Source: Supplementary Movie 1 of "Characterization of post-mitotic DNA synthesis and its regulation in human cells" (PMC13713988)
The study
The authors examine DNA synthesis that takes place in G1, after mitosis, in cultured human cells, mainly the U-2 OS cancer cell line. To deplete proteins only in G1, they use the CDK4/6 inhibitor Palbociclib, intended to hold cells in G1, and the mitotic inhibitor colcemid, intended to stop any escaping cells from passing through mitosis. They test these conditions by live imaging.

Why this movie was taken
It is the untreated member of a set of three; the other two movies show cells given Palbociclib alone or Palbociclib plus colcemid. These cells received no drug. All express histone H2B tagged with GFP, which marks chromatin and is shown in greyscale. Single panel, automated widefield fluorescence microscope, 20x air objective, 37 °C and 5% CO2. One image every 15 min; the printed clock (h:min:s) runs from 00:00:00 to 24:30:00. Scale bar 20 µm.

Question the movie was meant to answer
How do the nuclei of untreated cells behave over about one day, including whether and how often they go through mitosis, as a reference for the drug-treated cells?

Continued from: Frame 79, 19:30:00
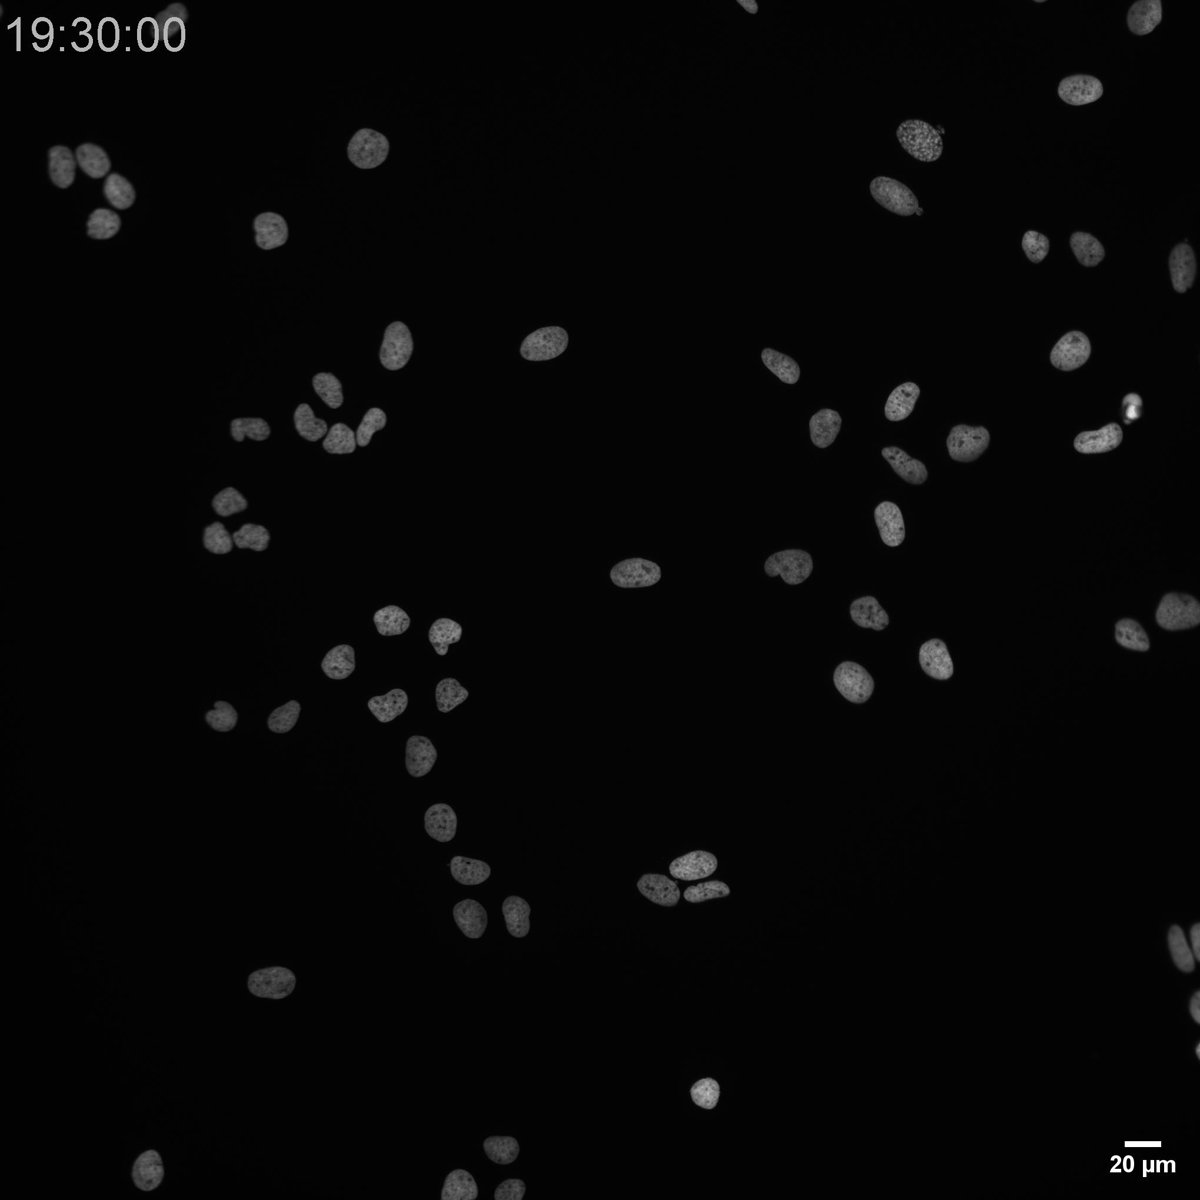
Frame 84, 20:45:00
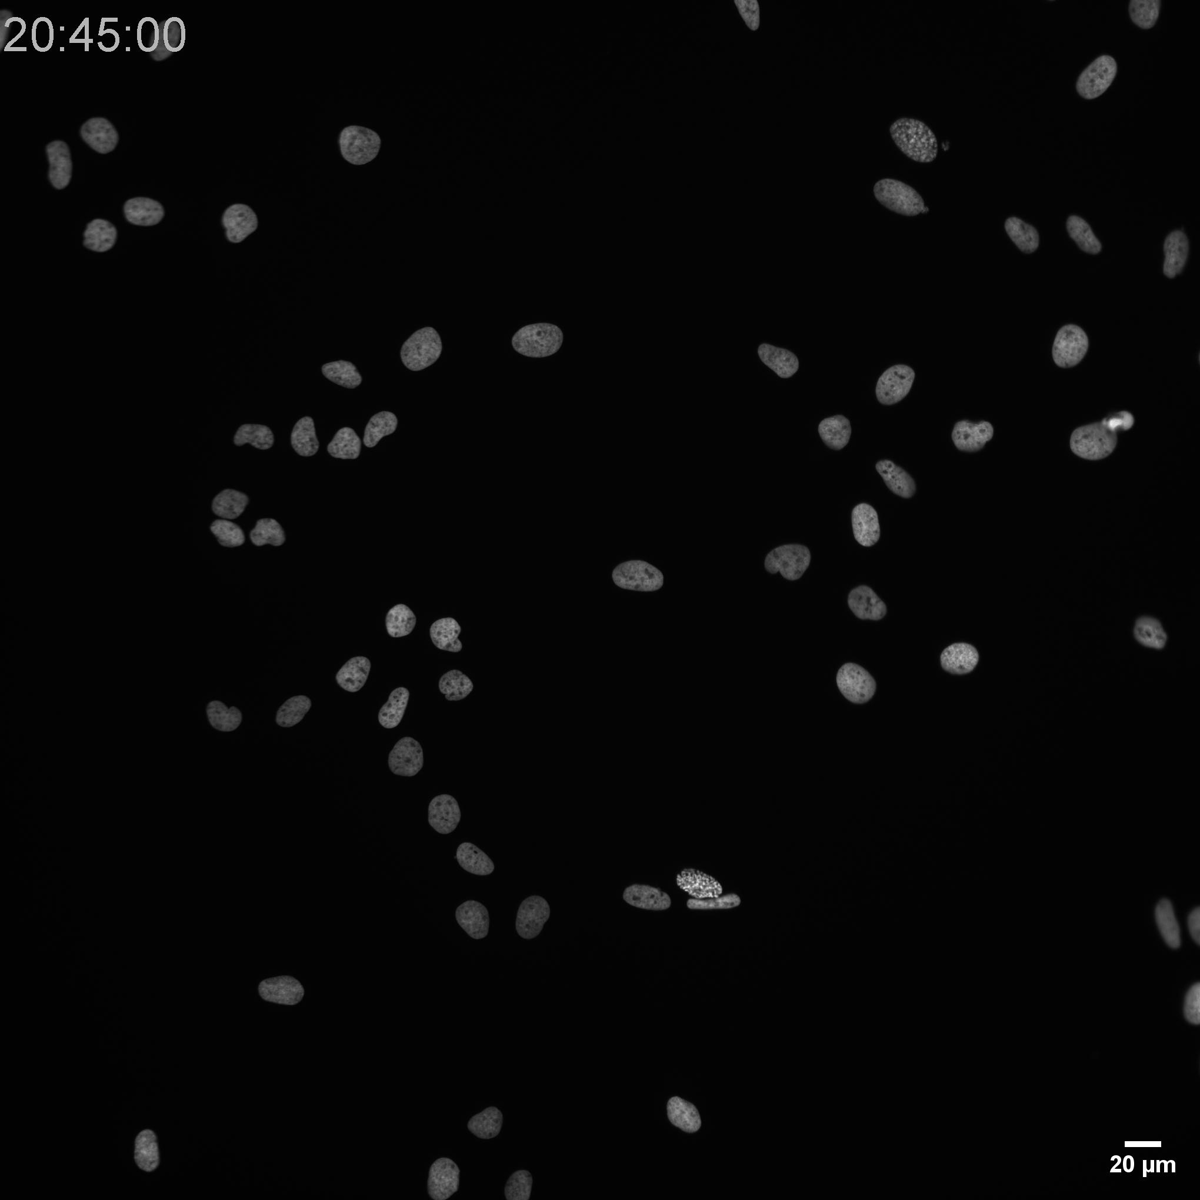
The untreated population completes no division in these 75 minutes, so the count stays near twenty, but one cell probably enters prophase. In the lower-central trio, the upper nucleus keeps fine interphase chromatin through 20:15 and tilts toward its neighbour by 20:30. By 20:45 its H2B is gathered into coarse, bright clumps within a still oval outline. Rising CDK1 activity and condensin are probably compacting chromosomes before the envelope breaks down. The upper nucleus with a micronucleus contrasts in pace: it is larger than most and goes on coarsening only gradually, perhaps in a prolonged G2. The trio's lower neighbour flattens into a thin bar, probably squeezed as the two cells press together.

The lone nucleus near the lower edge relaxes into a dimmer oval, favouring contraction over condensation. The nucleus beside the pyknotic body also broadens from its bent shape, although the debris now touches it.

Newborn cells disperse: the upper-left four spread apart, and the upper-right sisters smooth and elongate, separating from 29 to about 34 µm.

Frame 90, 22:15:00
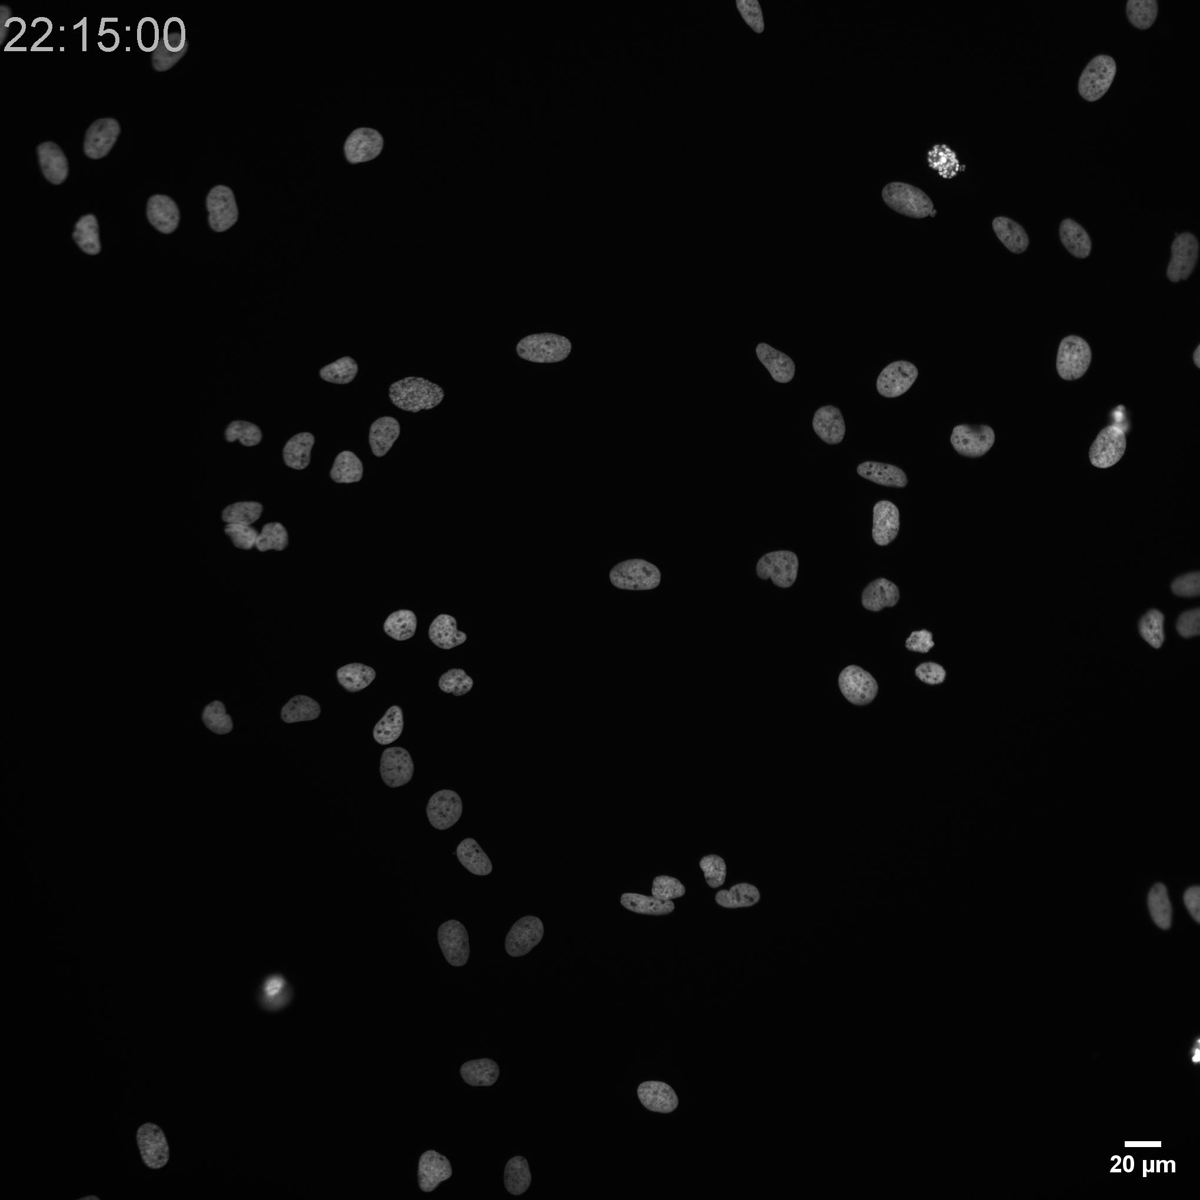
The untreated population starts dividing again: two cells complete mitosis, bringing the count to about twenty-two. The lower-central cell was indeed in prophase. It forms a plate by 21:00, parts its chromosomes by 21:15 and decondenses them by 21:45; its daughters lie about 26 µm apart at 22:15. The bar-shaped neighbour thickens again, supporting compression. Right of centre, a cell goes from a granular nucleus at 21:00 to a condensed chromosome mass about 32 µm away at 21:15, then holds a plate from 21:30 through 21:45 before anaphase by 22:00, perhaps while its checkpoint waited for late attachments.

The upper nucleus with a micronucleus condenses into distinct chromosome clumps by 22:15, probably prometaphase, so its hours of gradual coarsening probably were a long G2 or slow prophase. The micronucleus remains alongside; H2B cannot show whether its chromatin will join the spindle.

A lower-left cell condenses by 21:45, forms a plate-like body at 22:00, then a compact body with defocused haze, probably tilted anaphase, though death is possible. At the right edge, a large granular nucleus gives way by 22:15 to a bright chromosome clump partly out of view, probably the same cell rounding. An upper-left nucleus turns coarsely granular, perhaps entering prophase.

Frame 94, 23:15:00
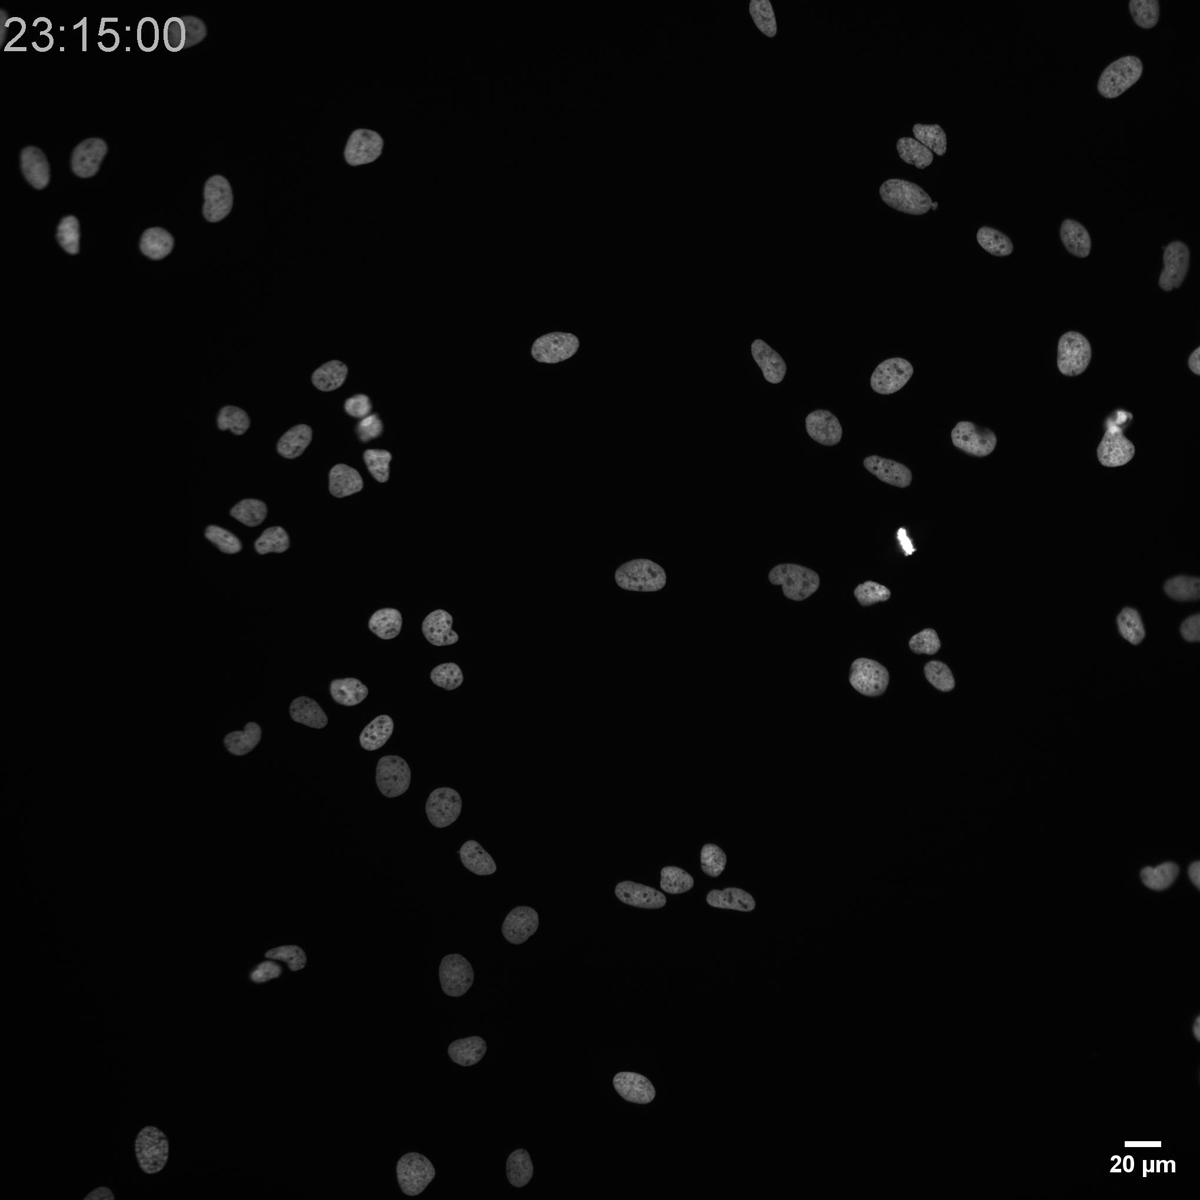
The untreated population finishes about three more divisions, bringing the count to roughly twenty-five, and a further cell reaches metaphase. The upper cell with a micronucleus passes its spindle checkpoint promptly: chromosome clumps at 22:15 form a plate by 22:30 and part by 22:45, leaving decondensing daughters about 12 µm apart at 23:15. Its micronucleus is not separately visible beside the bright plate, but at 22:45 a faint, blurred lump of chromatin trails one anaphase set toward its sister. This may be micronuclear chromatin lagging; in RPE-1 cells most chromatids from micronuclei misalign and missegregate (PMC6051344). No separate body is seen at 23:00 or 23:15, so the lump may have joined a daughter nucleus or lie hidden. The neighbour's micronucleus persists.

The granular upper-left nucleus was in prophase. Its chromosomes form an open ring at 22:30, probably arranged around the forming spindle, then a plate at 22:45 and anaphase by 23:00. The lower-left body becomes two lobed nuclei, confirming tilted anaphase rather than death.

Right of centre, another nucleus turns granular at 22:45, becomes loose chromosomes at 23:00 and aligns by 23:15. The nucleus below it narrows, perhaps squeezed by this cell's rounding.

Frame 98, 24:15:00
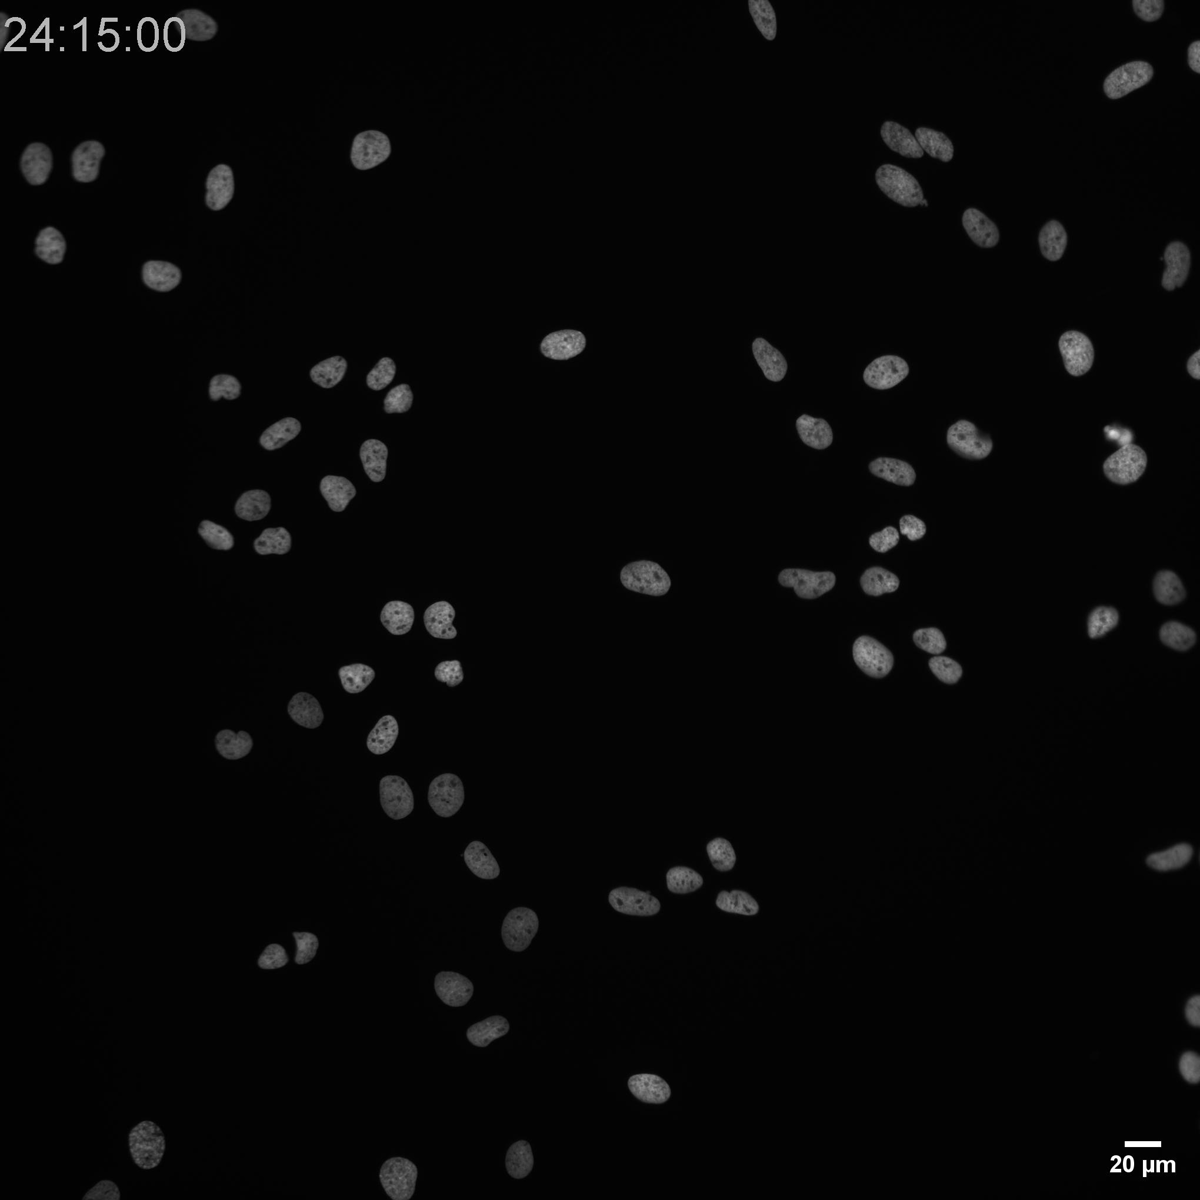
The untreated population completes about its twenty-sixth division, and by 24:15 no cell is visibly in mitosis. The right-of-centre cell keeps its metaphase plate through 23:30 while its checkpoint probably awaits the last attachments. By 23:45 its chromosomes form two compact sets, so separase has presumably cut cohesin; at 24:00 they are swelling but still bright, and by 24:15 they are dim, crinkled early G1 nuclei about 17 µm apart. The nucleus below regains a fuller outline, supporting squeezing by the rounded cell.

At the right edge, two interphase nuclei about 26 µm apart are in view by 23:30 where a condensed chromosome clump left the field at 22:15–22:30. They are probably its daughters, a twenty-seventh division completed out of sight.

Other newborn cells recover interphase form: the upper sisters' nuclei smooth into ovals as they separate from about 11 to 19 µm, and the newest upper-left pair also dims and smooths. The neighbouring micronucleus persists, and the pyknotic body still touches a nucleus.

Roughly seventy nuclei are now visible, against roughly three dozen initially. Some crossed the edges, but repeated, mostly prompt divisions show active cycling, the baseline for the drug-treated cells.

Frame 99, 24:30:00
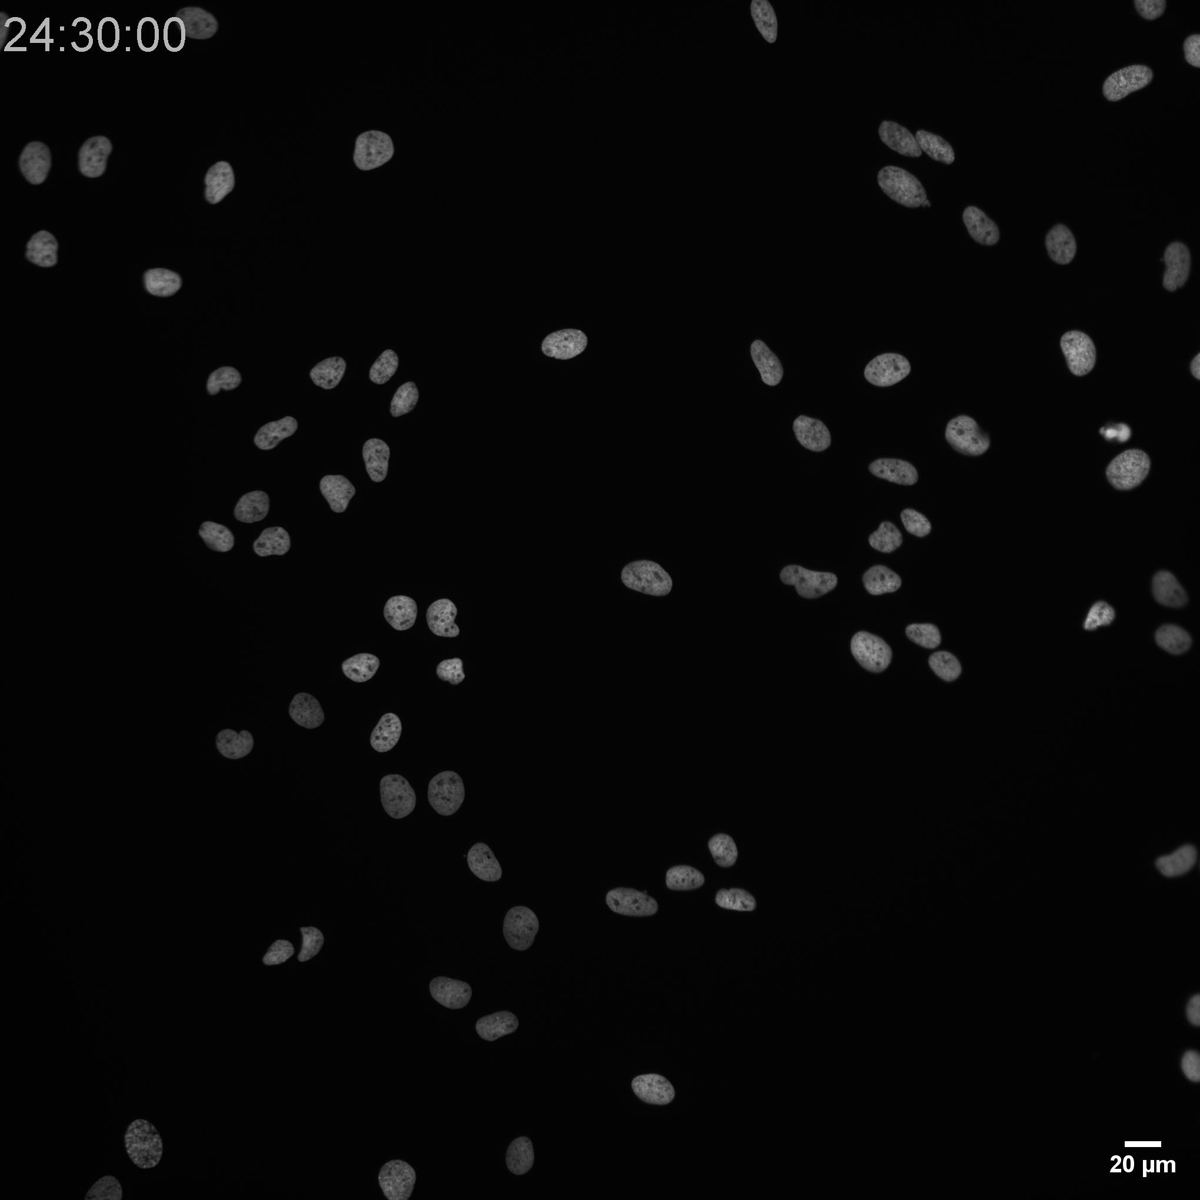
The untreated population ends the movie in interphase: no chromosomes condense into a mitotic figure or separate in this last step, so the count stays near twenty-six divisions. Early G1 recovery continues. Of the newest right-of-centre daughters, one nucleus is already a smooth oval while its sister stays lobed, about 18 µm away, again showing that envelope rounding need not keep pace between sisters. The newest upper-left pair moves from about 17 to 21 µm apart and both nuclei become smoother, probably as the cells respread and decondensing chromatin fills their envelopes.

A nucleus near the right side narrows, brightens and turns angular; earlier examples favour strain, but early condensation cannot be excluded. A lower-left nucleus remains coarsely granular, perhaps in late G2. The pyknotic body parts from its neighbour, as expected of loose debris.

Over about a day, most visible mitoses finished promptly and nuclear number nearly doubled, so these cells cycle freely without drug.

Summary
Untreated U-2 OS cells cycle freely. CDK4/6 helps G1 cells enter S phase, CDK1 later condenses chromosomes, and the spindle parts sisters once its checkpoint is satisfied. H2B-GFP reports only the chromatin: compact and bright in mitosis, dimmer as it decondenses in G1.

One cell already in mitosis divided by 00:15; the next two divided at 07:15 and 07:30. A fourth reached anaphase at 11:15, then divisions clustered, most densely at 14:15–17:00, and recurred until 23:45. I counted about 26, plus one probable division just outside the right edge after 22:15. Of the 25 followed from condensation, 23 reached anaphase within about 15–45 minutes; two neighbours at 09:45–11:30 took 75–90. Daughters began crinkled, and many became smoother and crawled apart over the next hours. Nuclei rose from roughly three dozen to seventy, although some crossed the edges. Interphase nuclei also migrated, bent and recovered. A small pyknotic body, probably a dead-cell remnant, never divided.

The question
Untreated cells enter and complete mitosis repeatedly, with no sustained mitotic arrest seen. The movie shows this clearly: condensation, plate and separation at 06:45–07:15, 12:00–12:30 and 18:30–19:00, plus the near doubling of nuclei between 00:00 and 24:30. Frequency is answered only partly. About 26 divisions from some 36 starting nuclei suggests most cells dividing about once a day, but edge crossings, imperfect tracking and 15-minute sampling blur this. I confirmed no cell dividing twice, so cycle length is unmeasured. H2B cannot separate G1, S and G2 or show DNA synthesis. In the companion movies, some cells given Palbociclib alone still divide (a plate at 08:45 is split by 09:00), whereas the field with Palbociclib plus colcemid holds many compact, bright chromatin bodies throughout and its nuclear count does not rise. I did not count divisions in either.

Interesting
Only one of about 26 divisions fell in the first seven hours. Chance is possible, but the later wave makes uneven cycle phases more likely, from plating, handling or shared ancestry. Moderately sure; vary the delay before imaging and track lineages with FUCCI.

The upper nucleus with a micronucleus coarsened gradually from about 13:00 and grew, yet divided only at 22:45, when a faint chromatin lump trailed one anaphase set; no separate micronucleus is obvious afterwards. Possibly damage lengthened G2, and micronuclear chromatin lagged before joining a daughter nucleus. In RPE-1 cells, 71% of divisions kept micronuclear chromatids as micronuclei and 29% reincorporated them (PMC6051344). Low confidence; image PCNA, a DNA-damage reporter such as 53BP1, and a tagged micronucleus through mitosis.

The central nucleus was already cleft at 00:00, stretched from about 25 to 34 µm by 03:30, shortened to 24 µm by 08:00, and lengthened again to 33 µm at 24:30. It showed no division, although its outline area grew by about half. A weak lamina under cytoskeletal pulling is plausible, as is a bridge remnant. The shape change is certain, its cause unsure; image lamin A/C and actin, inhibit myosin II or microtubules, and follow whether such cells cycle more slowly.

